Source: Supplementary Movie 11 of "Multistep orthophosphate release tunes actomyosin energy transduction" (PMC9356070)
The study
The authors ask how release of phosphate, a product of ATP hydrolysis, relates to the lever arm swing of muscle myosin. They combine modelling, single-molecule fluorescence and high-speed atomic force microscopy (AFM). For AFM they use purified rabbit skeletal muscle proteins: actin filaments on a lipid bilayer over mica, and heavy meromyosin (HMM), a two-headed myosin fragment.

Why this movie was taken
It is one of the AFM movies provided as raw data. Five recordings sit side by side, each with its own clock and scale bar; the fourth starts at about 9.65 s. Panels turn black at different times, and only the fifth is present in the last frame. Its clock runs from 0.15 to 17.85 s, about 0.15 s per frame. There is no fluorescent marker; in AFM images of this kind, brighter gold normally means higher. The condition is not labelled: it may be ADP alone, ADP with metavanadate, or ADP with para-aminoblebbistatin. It is also unsure which panels show HMM on one filament or between two. Scale bar length is not stated for this movie.

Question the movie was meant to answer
How are the myosin heads and lever arms positioned on actin, and does this change between frames?

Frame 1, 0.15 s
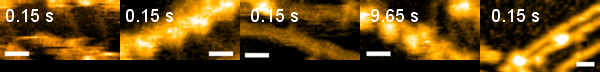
Purified actin filaments lie on a lipid bilayer, each a two-stranded helix of actin subunits that serves as a polar track for heavy meromyosin (HMM). Each HMM carries two heads, and each head has a motor domain that binds actin and ATP, plus a light-chain-bound lever arm that joins its partner's at a short coiled coil. In the usual cycle, a head holding ADP and phosphate is primed; actin binding speeds phosphate release, and the lever arm swings to produce the stroke. Which comes first is debated, and the recordings test it by looking at how the arms sit on bound heads. The nucleotide condition is unstated, so I cannot say whether these heads would be pre- or post-stroke.

At the start, filaments are present in all five recordings. In the second and fourth, tall, lumpy material rides along the filament, probably bound HMM, although actin's own helical relief could add to it. In the third, a tall mass sits on the upper filament, while the lower one is smoother and only faintly bumpy. In the fifth, two compact peaks rise well above neighbouring, roughly parallel filaments, and a thin link crosses the gap between two of them; these are candidates for HMM on one filament and bridging two. Streaks blur the first, where thin, low strands also cross the gap. No lever arm is resolved yet, so its angle remains open.

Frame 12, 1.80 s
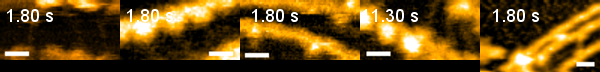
HMM appears to come and go on actin over this interval, while other molecules hold their sites. In the second recording, a tall, broad, faintly two-lobed mass appears on the filament between 0.90 and 1.05 s, stays put through 1.50 s, is only partly there at 1.65 s and is gone by 1.80 s, leaving the filament continuous. Two heads landing together and then detaching would fit, but so would a loose aggregate or a molecule knocked off by the tip. The filament's dimming and recovery around this visit probably reflect height rescaling, so I would not read them as binding.

In the third, two short projections, probably HMM, stick out from the same flank of the lower filament about two and a half scale bars apart. The peak that stands out at 1.80 s is one of them: it is already at that site from 1.35 to 1.65 s, and becomes conspicuous when the tall mass on the neighbouring filament leaves the view and the heights rescale, so this is not a new landing. The main peak in the fourth and the tallest in the fifth keep their places, consistent with long-lived actin attachment, and the fifth's thin link also persists. Its second peak loses height by 0.45 s but remains at its site. No motor domain can be separated from its arm, so no swing can be shown.

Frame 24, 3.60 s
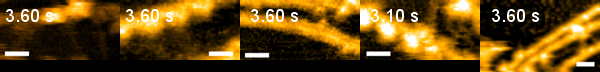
HMM probably leaves actin in the third recording, but not as one molecule returning to one site. Two flank projections are present at 2.10 s. At 2.25 s the one near the visible end of the filament is gone, and one stands about 1.3 scale bars from the mid-filament one. At 2.40 s only this newer projection is clear; at 2.70 to 3.00 s only the mid-filament one is; by 3.30 s, after a loose streak beside it at 3.15 s, the actin there is smooth. Because both sites are occupied at 2.25 s, two molecules, or the two heads of one HMM letting go in turn, fit better than a single head hopping. Tip force could contribute.

In the fifth, the tallest peak leaves its site by 2.10 s and moves about 0.7 scale bar along the filament. It is a similar distance farther at 2.55 to 2.70 s, farther again at 2.85 s and back near its 2.10 s position at 3.00 s. A lower peak beside it at 2.70 s belongs to a neighbouring filament and has been there from the start, so it is not a second head splitting off. By 3.30 s a tall peak stands farther along still, and the nearby peak that had held its place is lost. This forward and backward movement, while stationary peaks and the link stay put, suggests loose attachment with rebinding or tip displacement rather than directed stepping.

The fourth's main peak persists but becomes lower and more divided. No lever arm angle can be read.

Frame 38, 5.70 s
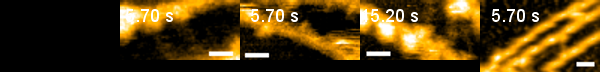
One HMM may bridge two actin filaments in the fifth recording. The molecule that had appeared farther along the actin keeps its site from 3.60 to 4.65 s, then by 4.95 s its tallest part lies slightly farther along, and it is low at 5.25 s. At 5.40 s a thin link with a small peak at each end spans two neighbouring filaments at this same site, once the view's jump is allowed for. By 5.55 s that span has gone and a fainter trace crosses the gap farther along, still faint at 5.70 s. A head on each filament, with one then letting go, would fit, but filaments touching or tip displacement could also explain it. The separate link between the next pair of filaments, present since the start, stays throughout.

The second recording gains a tall mass at the filament's edge between 4.35 and 4.50 s that stays through 5.70 s, probably arriving HMM or an aggregate. In the fourth, the two largest peaks hold their sites while a smaller neighbour disappears by 14.45 s, so attachment varies from molecule to molecule.

The third filament becomes irregular and bends, with projections across it by 5.10 s and a tall mass at the view's edge at 5.10 and 5.25 s. Because the actin itself shifts, movement of its lumps cannot be called stepping. The first recording has ended. Lever arm angles remain unresolved.

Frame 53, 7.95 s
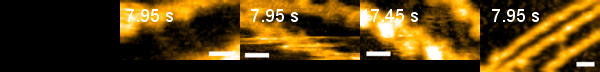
A second contact between actin filaments forms and goes in the fifth recording. Where the faint trace lay at 5.70 s, a little over one scale bar along from the 5.40 s link, a compact peak stands by 6.00 s. It is drawn into a thin link at 6.45 s, compact again at 6.60 s and absent from 6.75 s on. An HMM reaching between the filaments and then detaching would fit, as would touching actin. The link between the next pair of filaments behaves differently: it persists at one place throughout, as it has since the start, and may be a steadier bridge or a standing actin contact.

In the third, a tall mass, probably HMM or a cluster, is on the filament by 5.85 s and holds its place to 6.75 s, becomes streaky and flatter by 7.20 s and is gone by 7.65 s. A side bulge then appears nearer mid-filament, and streaks by 7.95 s suggest mobile material, perhaps pushed by the tip.

The fourth filament and its peaks drift together, so the tall mass appearing at its lower end may have entered the view rather than bound. The second's mass stays attached, and two thin, low strands cross from its filament toward the neighbouring one at fixed places. They could be HMM arms or tails spanning the gap, though nothing identifies them. No lever arm angle can be read.

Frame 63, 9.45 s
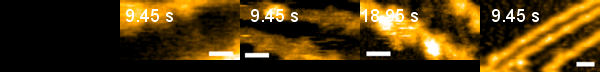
Mobile material, probably HMM, works on the sides of both actin filaments in the third recording. By 8.40 s a bulge extends from the upper filament toward its neighbour, and a tall lump stands on the lower filament by 8.55 s; by 8.70 s the two nearly close the gap. The upper bulge is still irregular at 9.00 s and smoothed out at 9.15 s. A tall mass elsewhere on the upper filament, glimpsed at 8.85 s, is clear at 9.15 and 9.30 s and lower again by 9.45 s. One molecule or cluster relocating would fit, as would separate binding and release. The actin deforms at the same time, so the tip or filament contact could also be responsible.

In the fifth, a thin link joins two long-standing peaks at 8.70 s, near where the filaments converge, and lasts a single frame. It lies far from the 5.40 and 6.45 s contacts, so it is a third site, not the return of an earlier bridge. The long-lived link between the other pair of filaments holds, apart from a dip at 9.45 s that one frame cannot turn into release.

The fourth's lower peak stays bound, while the smaller material between the main peaks becomes flatter and streaky, suggesting looser attachment. The second barely changes. No lever arm is resolved.

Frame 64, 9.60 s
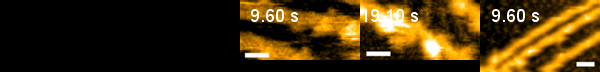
Over this single 0.15 s step, the attached myosin mostly holds its sites. In the fourth recording the tall lower peak, probably bound HMM or a cluster, stays on its filament, and the material farther up remains uneven and streaky. Attachment lasting much longer than one scan fits a strongly bound state, but with the nucleotide condition unstated it does not tell us which one.

The third recording changes most. A tall, streaked patch now stands on the upper filament near the edge of the view, where the actin was lower at 9.45 s. It could be HMM landing or moving loosely under the tip, but one frame cannot separate that from flicker. In the fifth, the parallel filaments keep their spacing and the link that dipped at 9.45 s is back, so the dip was too brief to be called release; the other small height changes are too slight to call binding.

The second recording has ended, so its disappearance is not detachment: its mass was still attached when last seen. No lever arm angle can be read.

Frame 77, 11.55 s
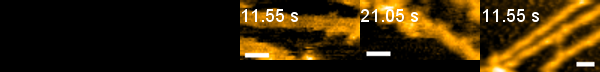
The fourth recording gives the clearest change of actin attachment so far. Its tall lower mass, probably HMM or a cluster, holds its site through 20.15 s and stands about one scale bar farther along the filament from 20.45 to 20.75 s. At 20.90 s it shows two peaks a little less than one scale bar apart, and by 21.05 s both are gone. The upper mass stayed put during the jump, so drift does not explain it. Release and quick rebinding, or a push from the tip, is likelier than stepping, because skeletal HMM is not processive in other work. The bare actin at 21.05 s still includes that stretch, so its loss was probably detachment rather than exit from the view. Two heads or two molecules could make the final pair.

In the third, the streaked patch is gone by 9.90 s; a bulge beside it persists to 10.65 s, then largely clears, suggesting release. A small peak stands on the lower filament from 11.25 s.

In the fifth, one side peak had kept its place since the start. It rises at 9.75 and 9.90 s and is lost by 10.05 s, as a tall peak appears about one scale bar away, where filaments converge, and stays. The upper filament is streaky at the same moment, so the tip may have moved the molecule. The long-lived link persists, fitting an HMM bridge or actin contact. No lever arm is resolved.

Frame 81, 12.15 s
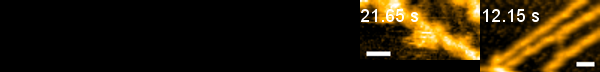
Material attached to the side of actin in the fourth recording, probably HMM or a small cluster, is mobile but does not leave. At 21.20 s streaks cross the filament there. By 21.35 s a broad, low bulge projects from one flank, farther along than the side material seen at 21.05 s, and it stays near that stretch, streaked and changing shape, through 21.65 s. A molecule held by a head while its other head or tail moves freely would fit, as would repeated brief binding or tip pushing. The filament's overall rise in height is probably rescaling.

In the fifth, the link between neighbouring filaments and the tall peak at their convergence hold throughout. The link's fixed place over many seconds sets it apart from the brief contacts seen earlier. A two-filament HMM bridge remains possible, but so does actin touching actin.

The third recording ends with a peak still on its lower filament, so its release was not observed. No lever arm angle can be read.

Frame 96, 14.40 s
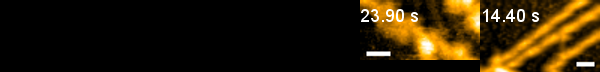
In the fourth recording, material on the side of actin, probably HMM or a small cluster, switches between a compact and a loose form before settling. The streaked bulge becomes a tall, compact peak by 21.95 s and is low and spread again at 22.40 s. By 22.85 s a peak and a streak stand farther along, and a compact peak then stands from 23.15 through 23.90 s, broken up only at 23.60 s. By 23.75 s a second, lower lump is visible farther along the same filament. A molecule whose free parts move until both heads hold actin could do this, as could brief release and rebinding or exchange with another molecule. Between 22.40 and 22.85 s the filament and neighbouring material also shift and the actin looks broader, so the peak's displacement is not evidence of stepping, and tip force may contribute.

In the fifth, the link between neighbouring filaments is nearly lost at 12.60 s, alongside a brief peak near its foot at 12.75 s, and is restored by 12.90 s at the same place, so the contact is long-lived but not rigid. An HMM bridge or touching actin both remain possible. Lever arm angles stay unresolved.

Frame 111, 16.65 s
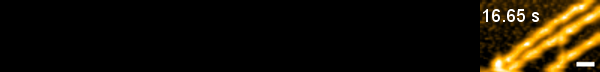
In the fourth recording two molecules or small clusters, probably HMM, leave actin one after the other. The compact peak is still present at 24.05 s, reduced amid streaks at 24.20 and 24.35 s, tall again at 24.50 s and gone by 24.80 s. The lower bulge on the same flank, a little over one scale bar farther along, coexists with it at 24.05 and 24.50 s, so it is a separate attachment rather than the same molecule moved. This bulge stays through 25.40 s; at 25.55 s streaks run beside the filament, and at 25.70 s, the last frame, the filament is smooth and bare although that stretch remains in view. Detachment is therefore likely, perhaps helped by the tip, since the filament also shifts.

In the fifth, the actin shows regular beads about 1.2 scale bars apart, probably the helical crossovers of its two strands rather than bound heads. By AFM, crossovers on bare actin lie about 36.8 nm apart (PMC4337605), which would make this scale bar roughly 30 nm. The link and the peak at the convergence persist, extending these contacts' lifetime without distinguishing an HMM bridge from touching actin. The far part of the upper filament is briefly broken up by streaks at 16.50 s, so it may be loosely held. No lever arm angle can be read.

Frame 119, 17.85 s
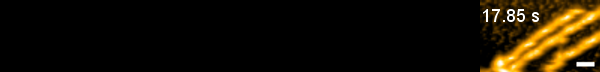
The upper actin filament in the fifth recording probably breaks or is pulled aside near the edge of the view. It runs out of view at 16.65 s, becomes streaky at its far part by 17.40 s, thins at the edge at 17.55 s, and by 17.70 s stops at a rounded end, while its neighbours still continue past the edge. At 17.85 s this end bends toward the adjacent filament. The visible retreat is at least 0.4 scale bar within about 0.3 s, or four or more subunits if the beads mark helical crossovers. That is faster than the roughly 6 subunits per second measured for ADP-actin shortening from its barbed end (PMC3181223), and the bending also points away from simple depolymerisation. Tip force is a likely cause; strain from attached myosin is possible, and a bend could mimic a break.

The tall peak where filaments converge stays put. The link between the lower pair is still present in the last frame, at the place it has held since the start, so it outlasted every other contact here. HMM bridging and actin contact are still not separated.

The recordings therefore end showing long-lived attachments alongside mobile material, but no lever arm angle or swing could be followed here.

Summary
Actin filaments on a lipid bilayer are tracks for two-headed HMM. A head holding ADP and phosphate binds actin, and phosphate release and the lever arm swing then produce the stroke. Bound heads stand above the filament, but none is labelled, so every HMM assignment here is probable.

Some material stayed attached for seconds. In the fifth recording a side peak kept its site from the start to 9.90 s; in the fourth a lower mass held through 20.15 s on its own clock, shifted, showed two peaks at 20.90 s and was gone by 21.05 s. Other material came and went: a mass sat on the second recording's filament from 1.05 to 1.50 s, and flank projections on the third's lower filament left by 3.30 s. The fifth's tallest peak moved forward and back along actin (2.10 to 3.00 s). Side material in the fourth alternated between compact and spread forms, and the last bulge was gone at 25.70 s. In the fifth, one link between filaments lasted the whole recording, while others were brief (5.40, 6.45 and 8.70 s), fitting HMM bridges or touching actin. Its upper filament probably broke or was pulled aside by 17.70 s. Tip force could contribute to all these changes.

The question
The movie answers the question only in part, for where material sits, and not for lever arm angle. Probable HMM lies on top of actin (second recording, 1.05 to 1.50 s), along its flank (third, 1.35 to 3.00 s; fourth, own clock 21.65 s) and possibly between filaments (fifth, throughout and at 5.40 s; thin strands in the second). These positions do change between frames: peaks shift, flatten, vanish and return. The third's flank projections resemble those on which lever arms are traced in the study's ADP recording (Supplementary Movie 2). Here, however, no frame lets me separate a motor domain from its arm, so I could not tell pre-stroke from post-stroke heads or follow a swing. The unstated nucleotide and unknown filament polarity limit interpretation further. Averaged or larger-scale images of single molecules would be needed.

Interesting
First, one link in the fifth stands in nearly every frame from 0.15 to 17.85 s, with brief dips at 9.45 and 12.60 s, whereas the contacts at 5.40, 6.45 and 8.70 s lie at three different places. An HMM with both heads strongly bound could last this long, or crossing actin could simply touch there. I am confident of the persistence, but not of the cause. Imaging actin without HMM, then adding ATP to HMM-bound filaments, would test it.

Second, low, thin strands cross the gap between filaments in the first, second and fourth recordings and keep their places for seconds; in the second, two lie a little over one scale bar apart. They could be HMM arms or tails reaching a second filament. They are repeatable, but their identity is a guess. Removing the tail by using single-headed S1, or leaving HMM out, should abolish them if so.

Third, the upper filament in the fifth loses its far part and gains a rounded end that then bends toward its neighbour (17.40 to 17.85 s), after briefly breaking into streaks at about 10.05 and 16.50 s. This could be severing under tip force or myosin strain. The change is clear, but breakage is only probable. Varying tip force, with and without HMM, and a wider view would help.

